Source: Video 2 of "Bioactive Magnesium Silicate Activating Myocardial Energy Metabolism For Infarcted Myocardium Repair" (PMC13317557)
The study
The authors mix heart muscle cells from 1-3-day-old Sprague-Dawley rats into GelMA (gelatin methacryloyl) hydrogel, with or without magnesium silicate particles, 3D-print the mix as porous grid patches, and test how the particles affect the cells.

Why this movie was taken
It is part of an early test of particle dose, using nanospheres (NS, about 500 nm, hollow). Living patches were loaded with a calcium dye kit (Thermo Fisher F14201; green, brighter when calcium rises) and filmed by fluorescence microscopy. Eight panels: columns are GelMA (no particles), 2NS-, 4NS- and 6NS-GelMA (nanospheres at 2, 4 and 6% of GelMA mass); rows are day 4 (top) and day 7 (bottom) of culture. The green grid is the printed, cell-laden hydrogel; the dark openings are the pores of the printed network. Nominal strand spacing is 1.2 mm. No clock or scale bar is shown; frame interval and playback speed are not stated.

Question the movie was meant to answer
Does calcium change over time in each patch, with what rhythm and coordination across the patch, and does this differ with nanosphere dose or day of culture?

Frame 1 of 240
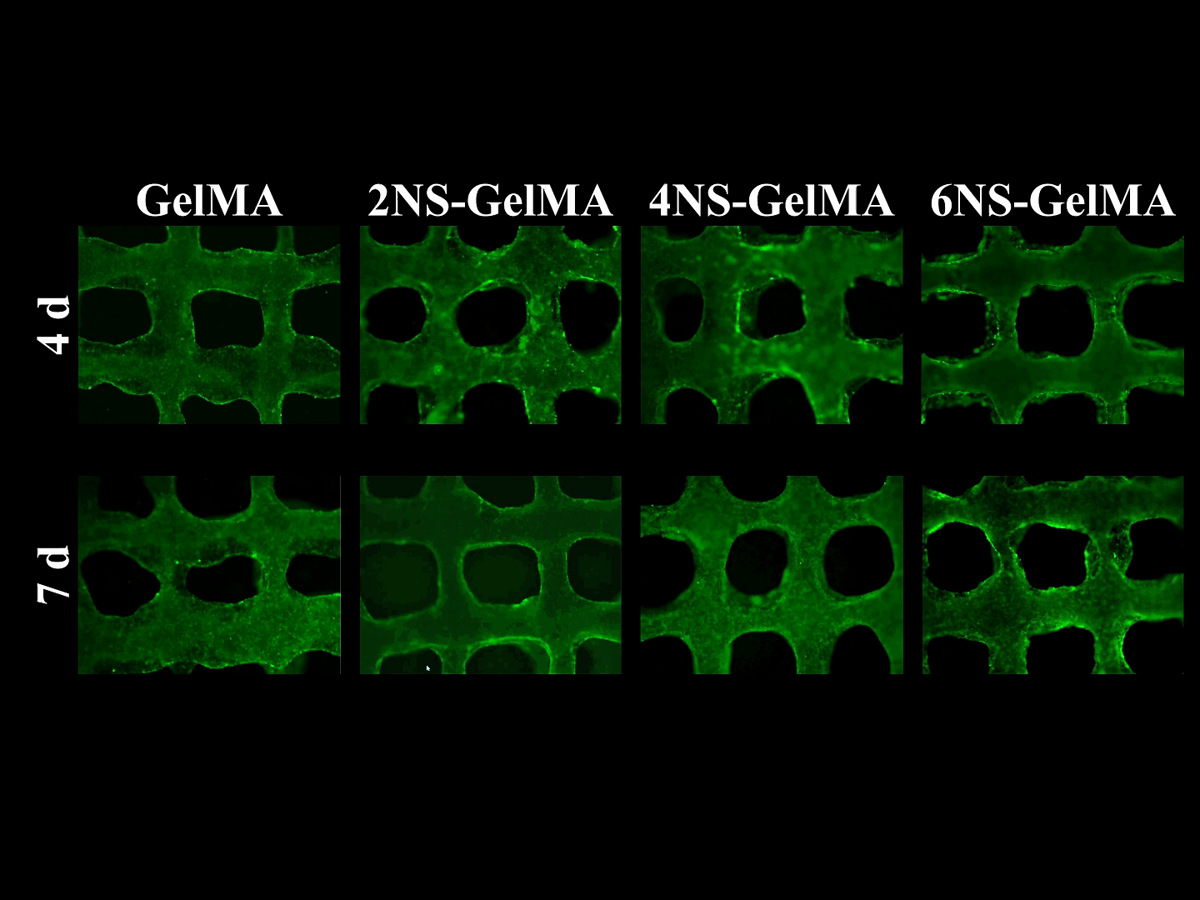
Neonatal rat heart muscle cells are suspended through each printed GelMA strand, and in this frame the calcium dye they have taken up makes the whole lattice fluoresce around its cell-free pores. In cardiomyocytes generally, an action potential opens L-type calcium channels, the entering calcium releases more from the sarcoplasmic reticulum through ryanodine receptors, and the rise drives contraction before SERCA and the sodium-calcium exchanger clear it. Neonatal cells often fire spontaneously, and gap junctions let neighbours fire together. The movie therefore asks whether these cells cycle calcium, and whether three more days of culture or more nanospheres link them into one beating tissue.

At this instant, signal fills the strands as a diffuse haze, probably cells blurred through the gel's depth, with bright points that are likely single cells or small clusters. Cells seem concentrated along many pore margins, especially in both 6NS patches, perhaps because nutrients and oxygen reach them best there, though edge optics could add to it. The day-7 4NS strands glow rather evenly, while the day-7 2NS strands are dim apart from their rims. One frame cannot separate resting calcium from a transient, and dye loading or exposure could explain differences between patches, so rhythm and coupling remain unknown.

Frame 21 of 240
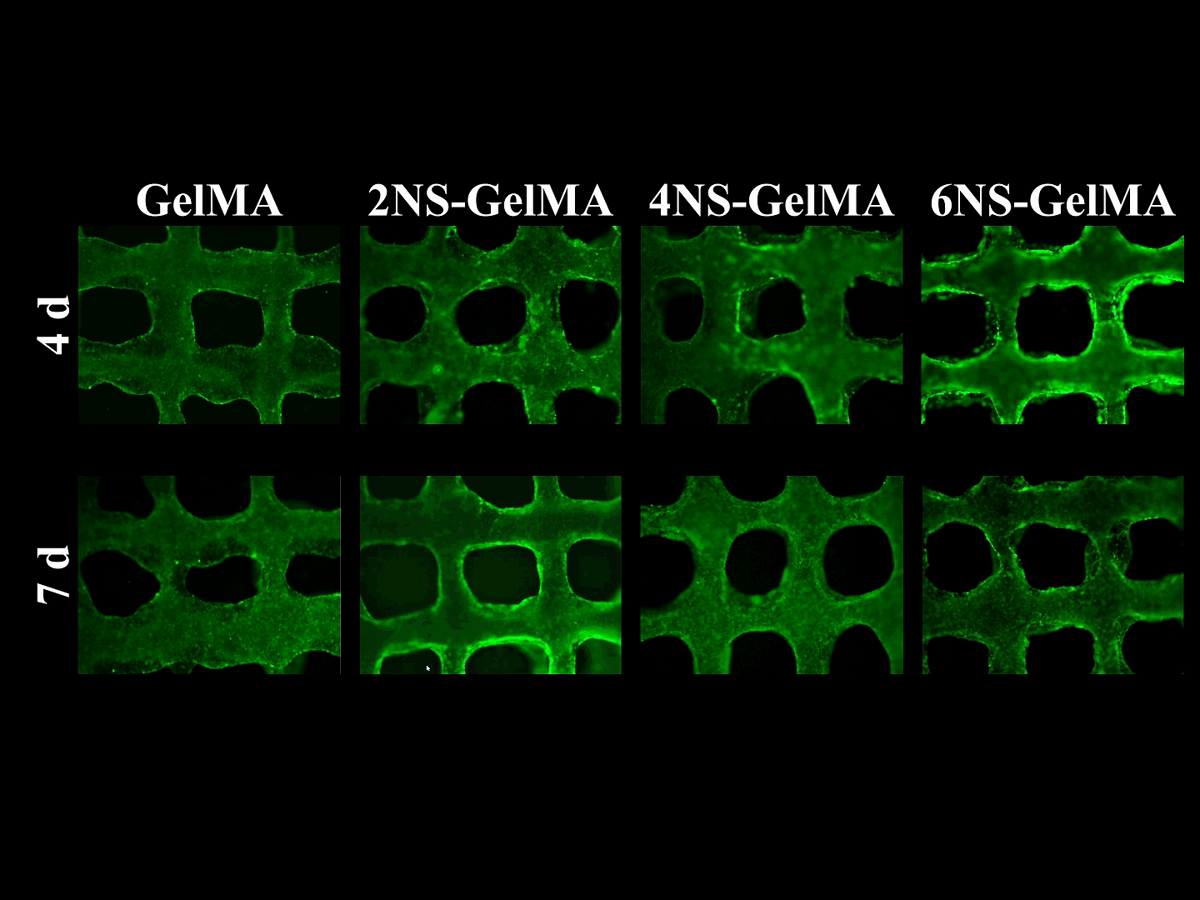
Heart muscle cells in several patches are now cycling calcium, and in some the rise passes from cell to cell. In day-4 6NS, cells first brighten along the upper strand and the margin of one side pore, then over the next five to nine frames the signal spreads down the connecting strand, around the central pore and into the lower strand. This moving front suggests conduction, probably through gap junctions, rather than a lamp or exposure change, which would brighten everything at once. In day-7 4NS, a lower pore margin lights first, adjoining strands follow, then the signal fades. Each panel's image renews only every two to three frames, so shorter lags are not resolved.

Day-7 2NS cells rise, fall and rise again, the first sign of repetition; day-4 GelMA gives one strong transient around its central pore, so particles are not required. Day-4 2NS cells carry a faint rise of some 10-20% from one lower corner along the lower strand, and day-4 4NS cells flare separately at a few pore margins. Day-7 GelMA barely changes.

The earlier rim contrasts partly reflected timing: day-7 6NS was captured at higher calcium and has since dimmed, while day-7 2NS was between transients. Dose ranking is premature.

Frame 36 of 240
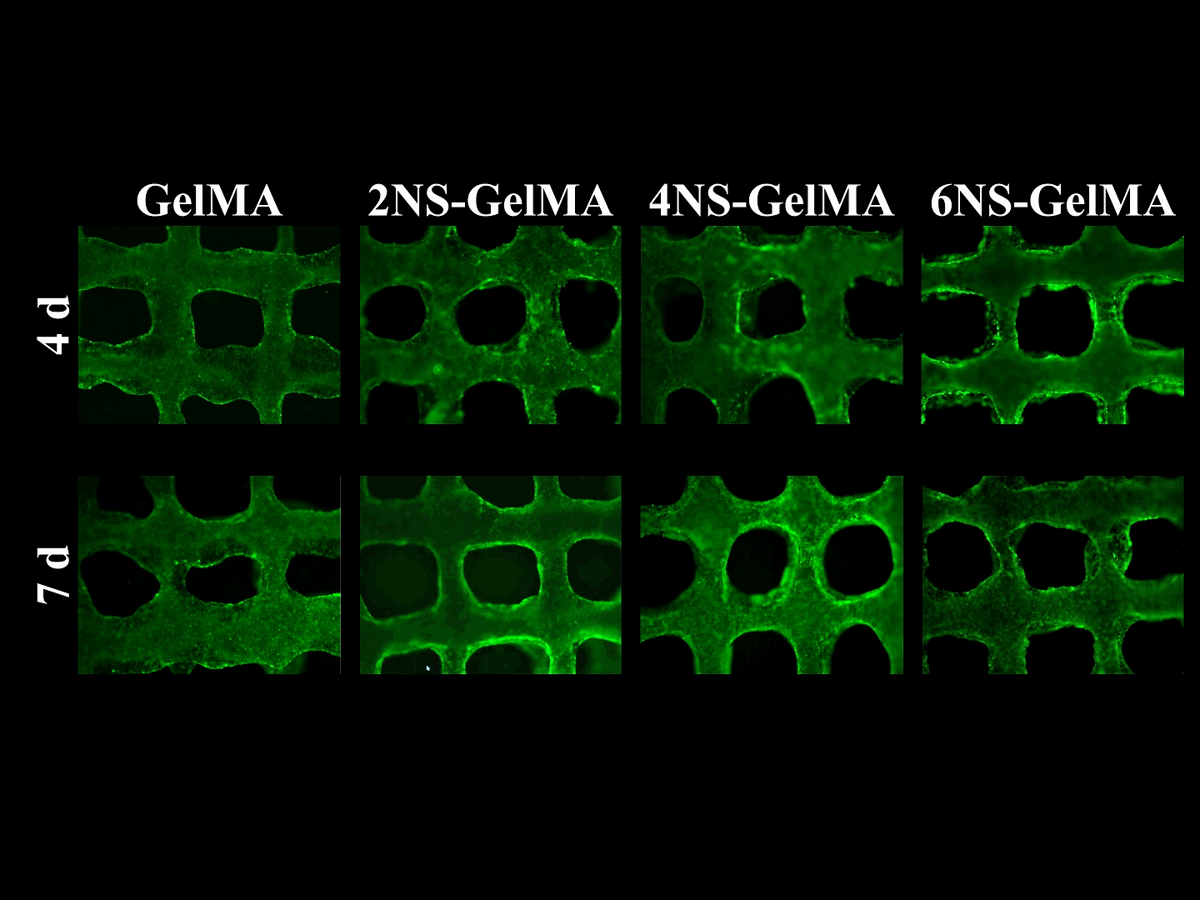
Day-7 4NS cells fire a second transient: a lower pore margin lights first, then calcium jumps around the central pore and along the strand shared with its neighbour within about four frames, while the opposite upper corner still lags. As in the first transient, one region leads, which fits a local pacemaker-like group recruiting coupled neighbours.

Day-7 2NS cells fall to a low level and then rise again across most visible strands, about ten frames after their last high, before starting to decline. This supports a repeating, largely shared rhythm.

In day-4 6NS the wave has filled the patch and calcium now drains gradually. The quick rise and slower fall suit rapid channel-driven release followed by pumping through SERCA and sodium-calcium exchange.

Day-7 GelMA was nearly still, but its cells now brighten in sequence, from a side-pore margin to the lower edge and an upper pore margin, then the central pore's rim. Particle-free tissue is therefore active too, though its regions peak at different times, perhaps through slow or patchy coupling. Day-4 2NS cells extend their faint rise into the upper strands, so that most of the patch has taken a turn, then drain. Day-7 6NS cells start to fire along one side-pore margin, and day-4 4NS cells only at scattered margins.

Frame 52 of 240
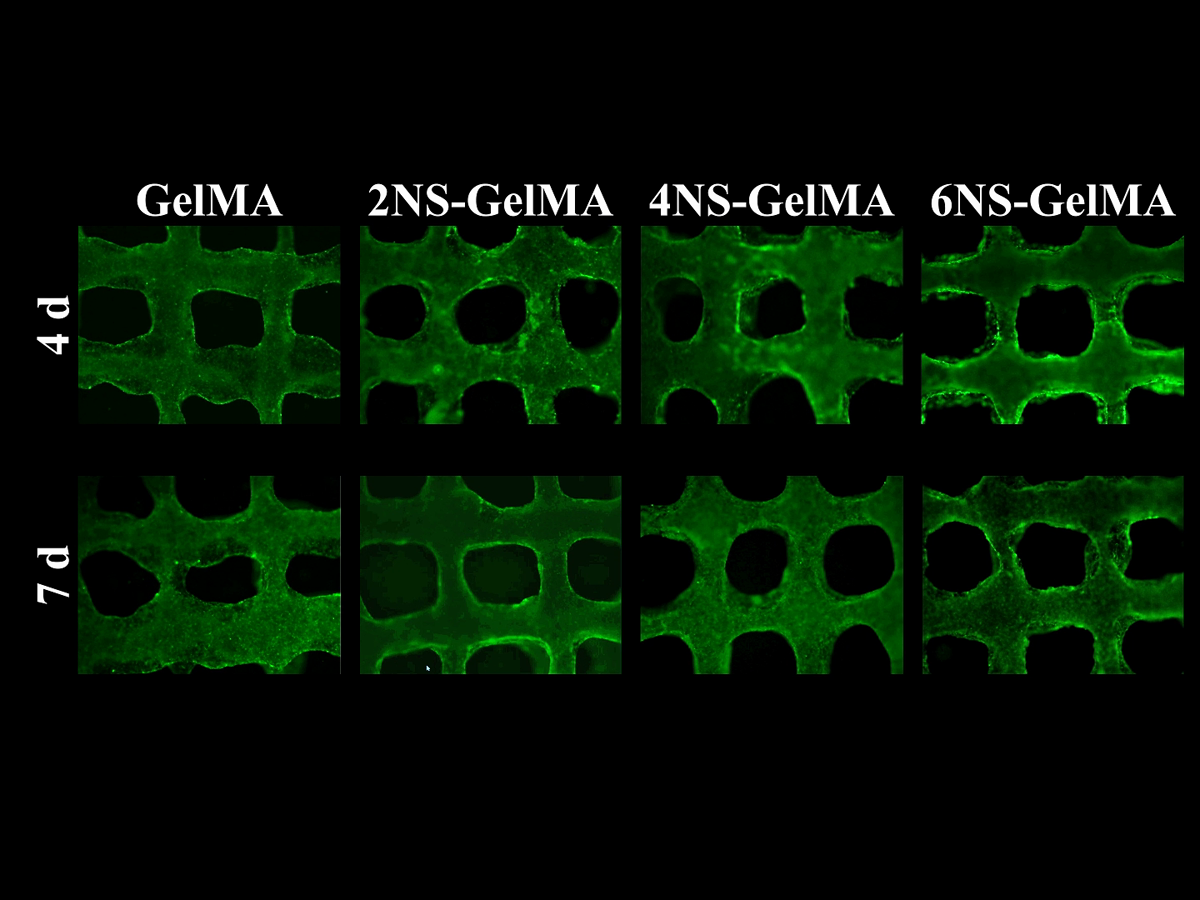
Cells in day-7 2NS complete another full cycle. Calcium drains to near rest, rises first around the upper pores, is strongest along the lower strands about three frames later, then falls again. Its highs have come 10 to 16 frames apart, about 14 on average. Since the images renew only every two to three frames, that scatter is compatible with a steady pacemaker-like rhythm, and the lag suggests conduction across the patch.

Day-7 4NS cells lose most of their transient within about five to eight frames, consistent with SERCA and sodium-calcium exchange clearing calcium, then stay quiet. They therefore pause longer between transients than 2NS cells.

In day-4 6NS a new rise interrupts the decline, confined largely to the lower strand, so this patch also fires repeatedly. Day-4 GelMA cells fire again too, but mainly along a side-pore margin rather than around the central pore, suggesting separate or incompletely coupled groups. Day-7 6NS cells pass a slow wave: after a side-pore margin fires, the lower strand follows, then some five frames later the connecting strand on the far side of the central pore. Coupling there is slow rather than absent.

Day-4 2NS cells fire faintly again, from an upper corner down one side; day-4 4NS margins flare out of step.

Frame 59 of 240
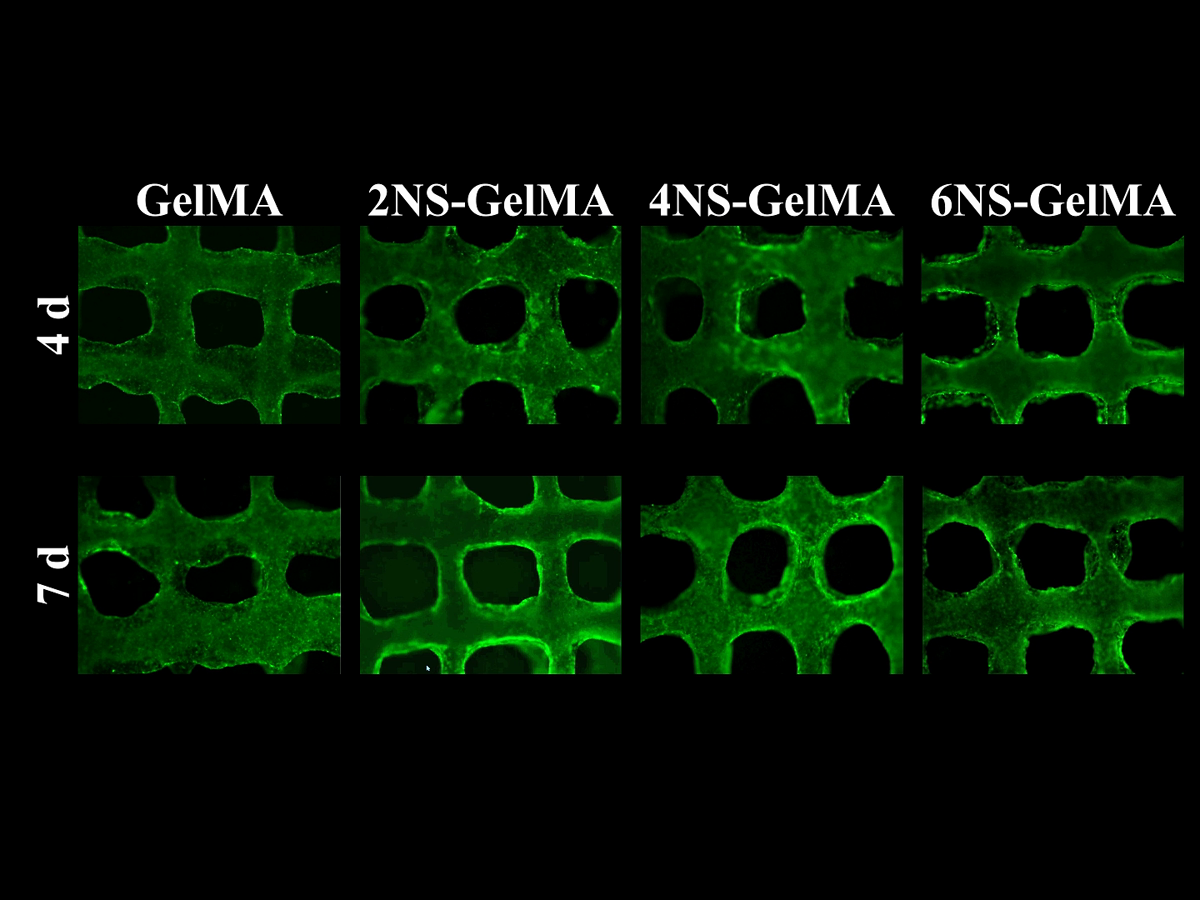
Day-7 2NS cells fire again on schedule: calcium drains toward rest, a faint rise appears in an upper strand and the adjoining pore margin, and in the next fresh image most visible strands are bright, about 12 frames after the last high. The tissue looks well coupled and seems to follow one pacemaker-like region, with most of the conduction too fast for this sampling to resolve.

Day-7 4NS cells end their pause with another ordered beat. Calcium rises along one lower pore margin, then the next, and within about four frames in the strand between the central pore and its neighbour, with both facing rims. Because those steps fall in successive images, they read most simply as a wave travelling around the patch, although two loosely coupled groups firing in turn are not excluded.

Day-7 GelMA cells brighten again at the side-pore margin that led before, probably a recurrent initiation site. Day-7 6NS cells start another wave at a side-pore margin and along the lower strand. Day-4 6NS is in its clearance phase. Day-4 2NS cells pass their faint rise along the lower strand, away from the corner where it began. In day-4 4NS, calcium fades along one lower pore margin while the central pore's lower rim rises, so cells there cycle locally without recruiting the patch.

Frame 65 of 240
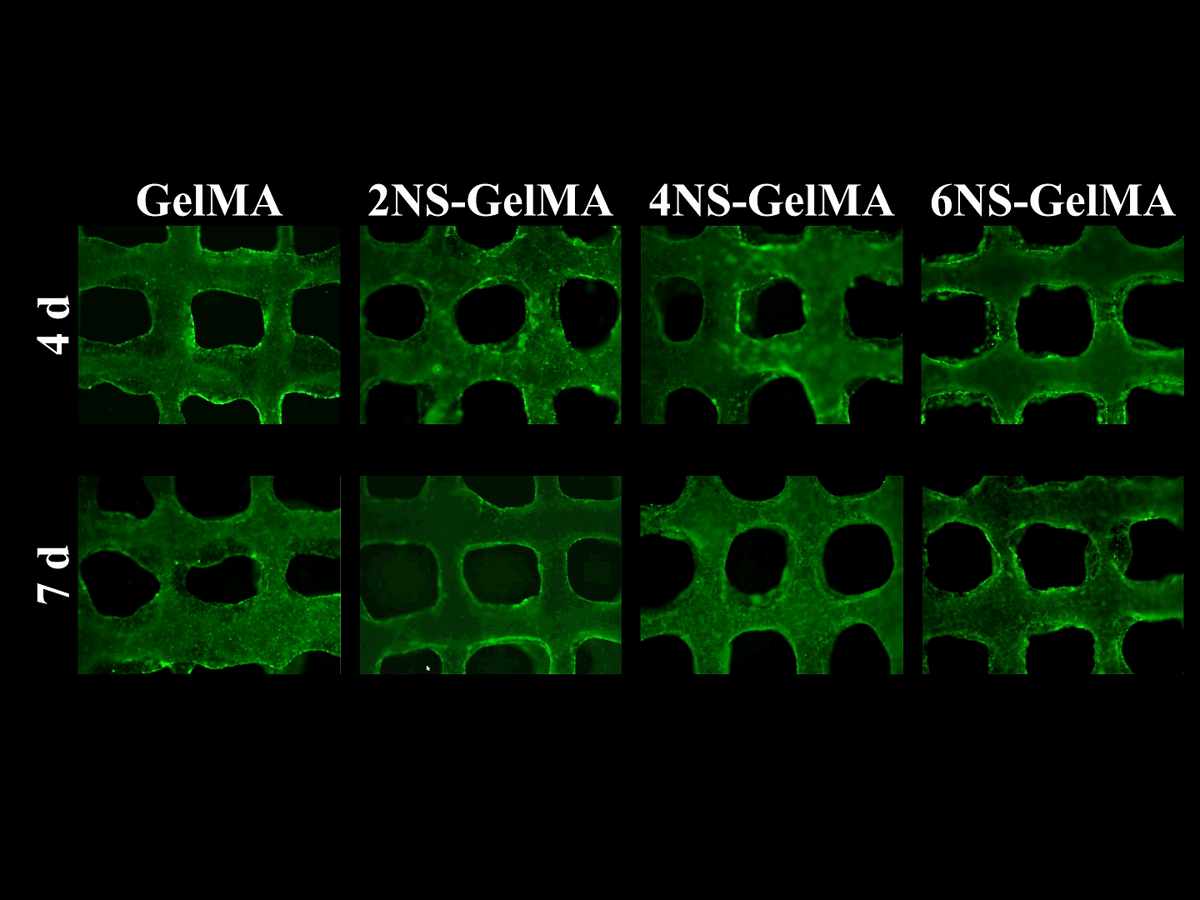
Day-7 4NS cells complete their transient by passing it across the patch. As calcium falls around the pore that flared first, cells on the far side of the central pore and at an upper corner brighten over the next one or two frames, then the whole patch drains. This ordered lag favours conduction linking the regions over the fully separate groups considered earlier.

Day-4 GelMA cells fire again in two places at once: along an upper pore margin, and along one side of the central pore with the strand leading to the lower pore margin. A frame later the opposite side of the central rim has joined. The central group therefore fires repeatedly even without particles. Its calcium falls much more slowly than it rose and remains partly raised, consistent with clearance lagging behind release.

Day-7 2NS cells spend the interval in clearance, nearing rest after about six frames; the lower strands stay bright longest. In day-7 GelMA, the side-pore margin fades while cells along the lower edge brighten, again out of phase. Day-7 6NS cells carry their wave from the lower strand into the connecting strand beyond the central pore. Day-4 2NS calcium drains last from the lower strand, and day-4 4NS cells flare only at separate margins.

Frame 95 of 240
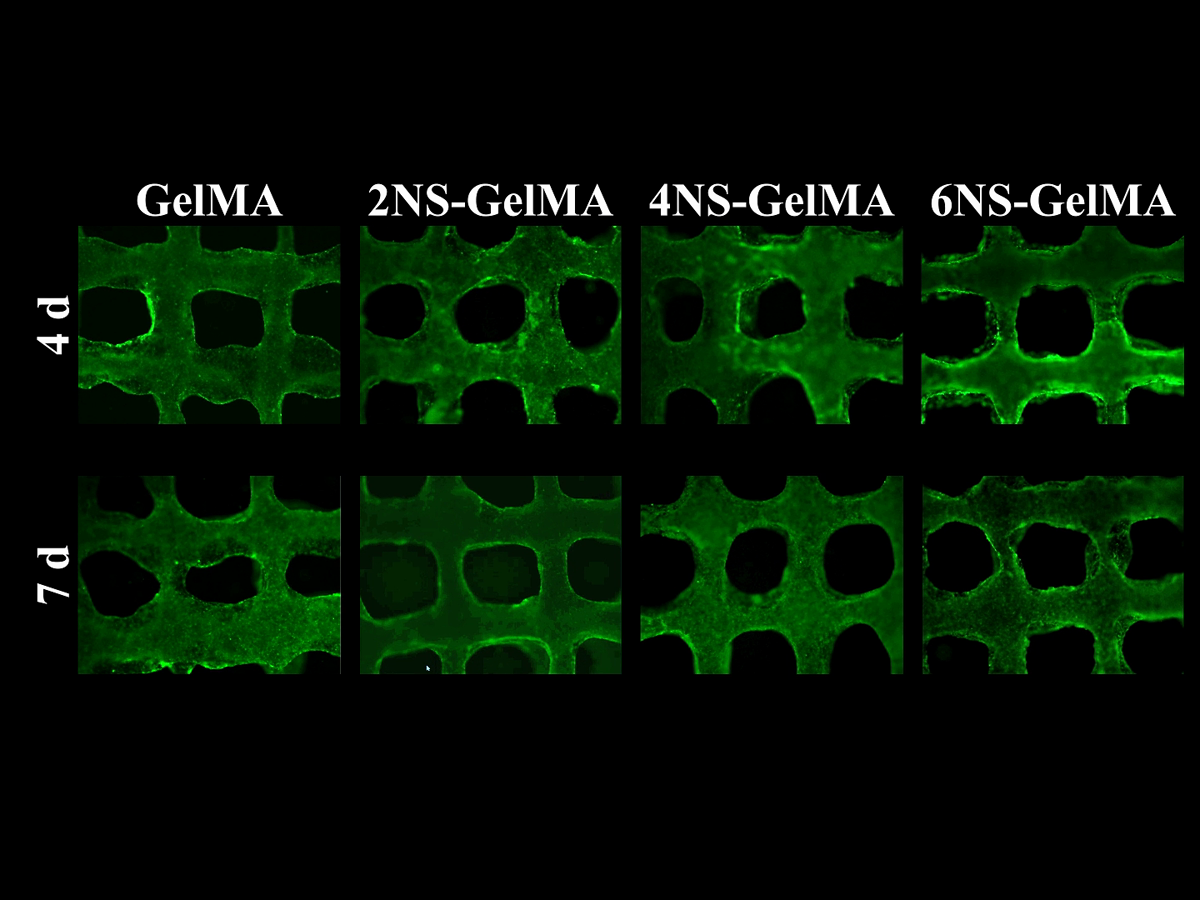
Day-4 6NS cells end a long rest, near baseline for some 25 frames, with a strong rise through the lower strand while the upper strand stays low. The lower strand also dominated the previous rise, so it probably holds a recurrent initiation site, although the front's direction is unresolved here.

Day-7 4NS cells repeat their earlier order: lower pore margins lead, the strand beside the central pore follows three to seven frames later, then an upper corner, and calcium drains. The stable route comes with about 22 frames between transients. Day-7 2NS cells peak twice, some 11-14 frames apart.

Day-4 GelMA cells finish the previous beat along the upper rim of the central pore, about six frames after the lower rim; later the side-pore margin fires without the central group, supporting incomplete coupling. In day-7 GelMA, one round enters from the lower edge and reaches the central rim about five frames later; in the next, an upper pore margin leads, so the rim can be recruited from more than one side. Day-7 6NS cells fire first in the lower strand this time, spreading both ways. Day-4 2NS cells pass a faint rise from an upper corner down to the lower strand; day-4 4NS stays local.

